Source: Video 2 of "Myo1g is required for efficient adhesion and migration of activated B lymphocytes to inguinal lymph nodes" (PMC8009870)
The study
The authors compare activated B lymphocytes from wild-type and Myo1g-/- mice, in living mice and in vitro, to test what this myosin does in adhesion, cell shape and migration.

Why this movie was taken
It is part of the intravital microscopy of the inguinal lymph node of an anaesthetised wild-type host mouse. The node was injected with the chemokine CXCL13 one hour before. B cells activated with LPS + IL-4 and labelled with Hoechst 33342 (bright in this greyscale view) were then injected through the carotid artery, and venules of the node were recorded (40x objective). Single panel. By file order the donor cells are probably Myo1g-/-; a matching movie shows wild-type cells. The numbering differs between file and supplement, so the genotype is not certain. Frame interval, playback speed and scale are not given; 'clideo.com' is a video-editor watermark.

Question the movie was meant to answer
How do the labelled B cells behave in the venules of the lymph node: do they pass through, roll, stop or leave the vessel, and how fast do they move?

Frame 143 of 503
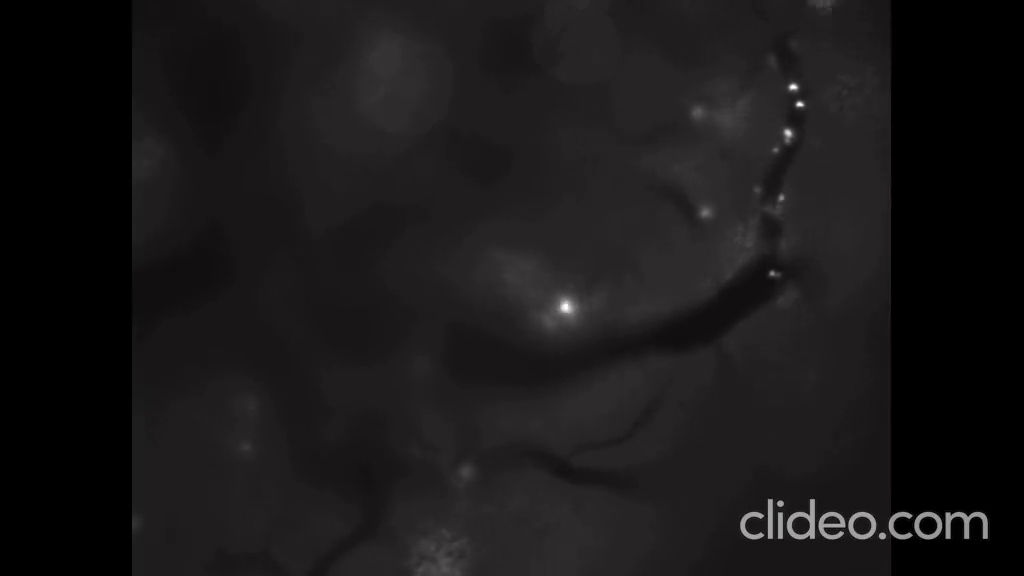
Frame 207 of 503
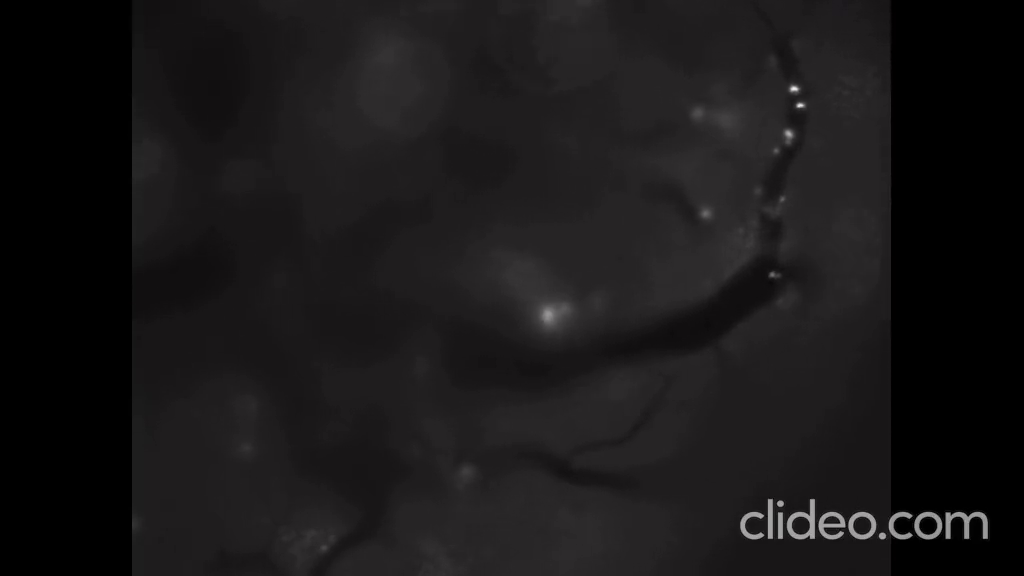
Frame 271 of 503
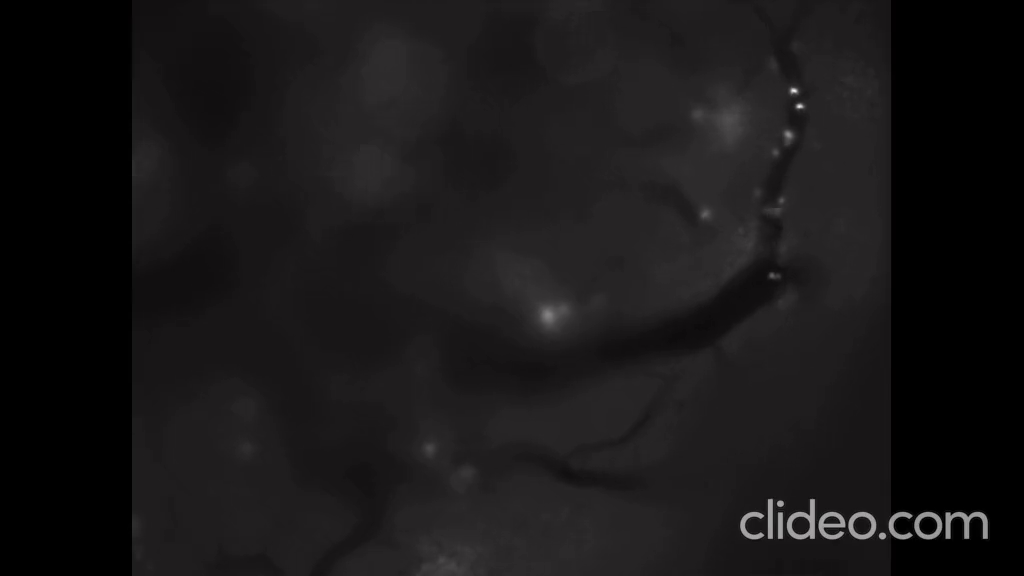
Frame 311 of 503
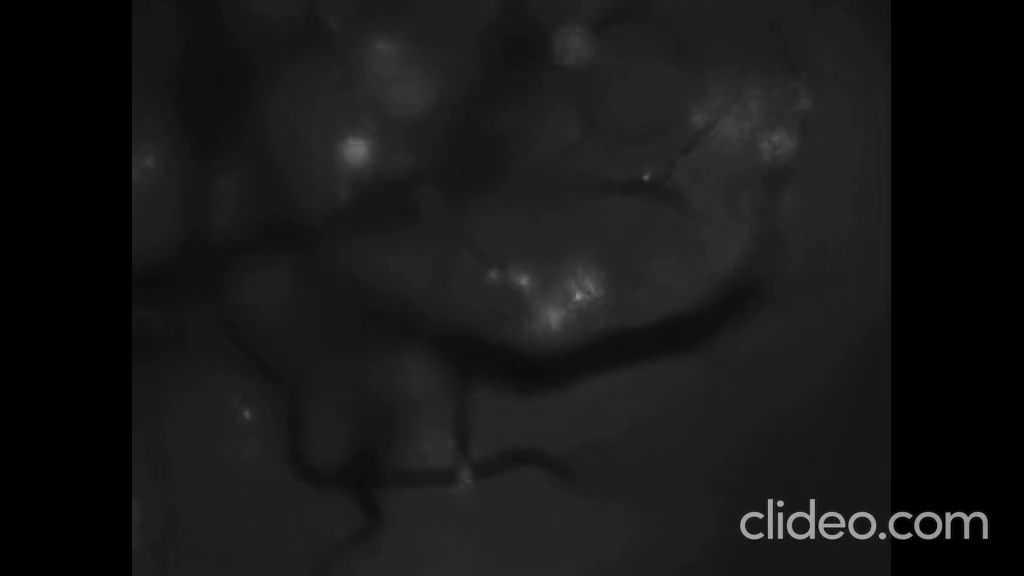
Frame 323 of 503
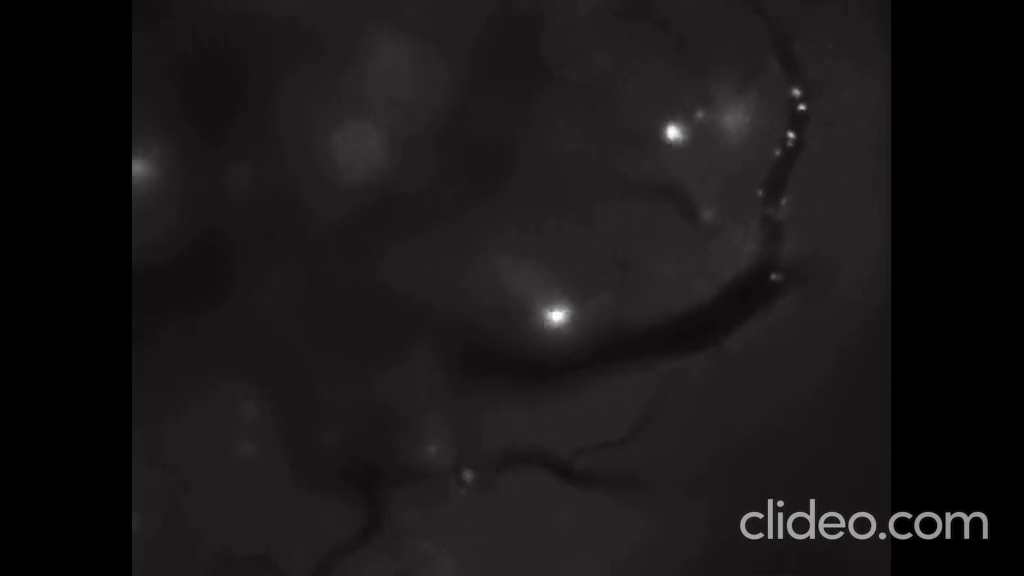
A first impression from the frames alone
New cells stop where earlier cells already sit. At least two newcomers slow and stop beside the same dim residents next to the wide venule (about 169 and 455). Another stops beside the first string residents at about 481. Other wall stretches in view are passed repeatedly without capture. This could mean local sticky endothelium, a flow trap, or adherent cells helping to capture later ones, as leukocytes are known to do in other settings (secondary capture). The late capture at the wide-venule patch overlaps the residents and creeps slowly, so cell-cell contact is plausible. There are only three clear events.

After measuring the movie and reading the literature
Three late B cells stop beside earlier cells
In one film of a mouse lymph node, all three labelled B cells that stopped and stayed came to rest beside earlier cells, but earlier cells line so much of the route, and are passed so often, that this is what chance would give and does not show that cells catch one another.

The test the claim needs, whether cells stop beside earlier cells more than chance and traffic predict, was run and does not support it. Blocking adhesion, a second dye and depth could not be tested.

Activated B cells pass one by one through lymph-node microvessels whose walls already carry dim cells. Three of three newcomers that stopped and stayed came to rest within about one cell width of such a resident. One ran in at frame 161, braked for four frames on one resident and rested from 169 about 6 px from a second. Another settled from 456 between the first resident and the cell captured at 169. A third came down the narrow string and settled at 480-484 about 9 px from a resident. Residents fade as that first captured cell does, so they are probably bleached earlier donor cells (inferred).

Residents are also passed freely: about six cells cross the patch and leave, against two captures; at least six tracks cross string residents, against one. The route is crowded: 46-62% of it lies within 16 px of a resident, 66-82% if faint marks count. The three lasting stops lie 7.3 px from residents, against 17.1 expected from traffic (p=0.11), or 9.3 with faint marks (p=0.39). All eleven stops are no nearer than chance (p=0.37-0.81). Temporary stops favour no resident when only clear ones count; that contrast with lasting stops is what keeps cell-assisted arrest open, but three events cannot carry it.

The patch is not simply the wall of the wide venule. Passing cells draw a sharp V there, and one brakes at its vertex at about 317-323 before leaving. Other cells come in from the left, so it may be a confluence or overlapping vessels. Residents and newcomers sharing a good site looks the same as residents catching newcomers, since residents are there from frame 1.

The one comparable movie does not repeat it: its single new lasting signal had no visible resident beforehand, at fivefold coarser time.

The paper plots adhesion by venule order (Fig. 1g) but maps no arrest sites and does not discuss cell-cell capture. Secondary capture and arrest at expansions are published in PMC6008471, exit hot spots for lymph-node B cells in PMC9715433. What is left as new is three adjacent arrests in one film.

Seen: the three arrests. Untested: any cause. I put ordinary arrest at favourable or busy sites at about 75%, cell-assisted arrest at 15%, overlap of depths at 10%.

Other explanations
(1) Secondary capture by, or lodging on, an adherent cell: about 15%. For: E1 brakes on P2 then rests at P1; E2 settles between P2 and the E1 cell; E3 abuts R2. Against: most cells cross the same residents; position tests do not exceed chance; no repeat in 1 testable movie. Needs blocking of L-selectin/PSGL-1 and two dyes, which cannot be run here. 
(2) Different depths or vessels overlapping: about 10%, patch only. For: strong blur changes on the left arm and cells arriving from several directions. Against: E1, E2 and residents are similarly sharp and share a path. Needs 3D views. 
(3) Splice, duplicate, focus artefact: rejected for E1, E2, E3. 
Chance adjacency and a sticky or geometric site are both inside the best explanation; this movie cannot separate them, because residents already occupy the favoured places at frame 1.

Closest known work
Nearest: PMC6008471 (opened by passages). In microchannels mimicking venules, earlier adherent leukocytes nucleate 'secondary capture'; filtering to single cells or adding red cells all but removes it; arrest in vivo is prominent at expansions. Same: the proposed effect and its geometric rival. Differs: human blood cells in a device and inflamed pial vessels. 
PMC9715433 (opened by passages): hot spots where T and B cells cross the wall of lymph-node HEVs. Differs: exit sites in 3D, not luminal arrest beside earlier cells. 
PMC6209203 (opened by passages): selectin bridging on activated T cells; mechanism only. 
PMC6107195 (abstract only): adhesion at a curved wall. 
Source PMC8009870 opened. Classical secondary-capture papers were recalled but not returned by searches: leads only. 
Left as new: three examples of adjacency for activated B cells in one lymph-node film, with no tested cause.

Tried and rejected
Uniform and traffic-weighted randomisation, with strong marks only and with faint marks: no excess beyond chance, but n=3 has little power, stops were read by eye, and traffic coverage at the far end of the patch path is poor. Speed near versus away: string 5.5 near, 4.0 away; patch 1.0 near, 7.0 away; the patch value is dominated by captured cells and not independent. Automatic tracks include flicker of residents and merges, so they were checked on kymographs and frames. My first reading, a simple one-way bend, is weakened by cells arriving from the left. Repeat in MOESM2: none. Not possible here: depth, flow, blockade, second dye.

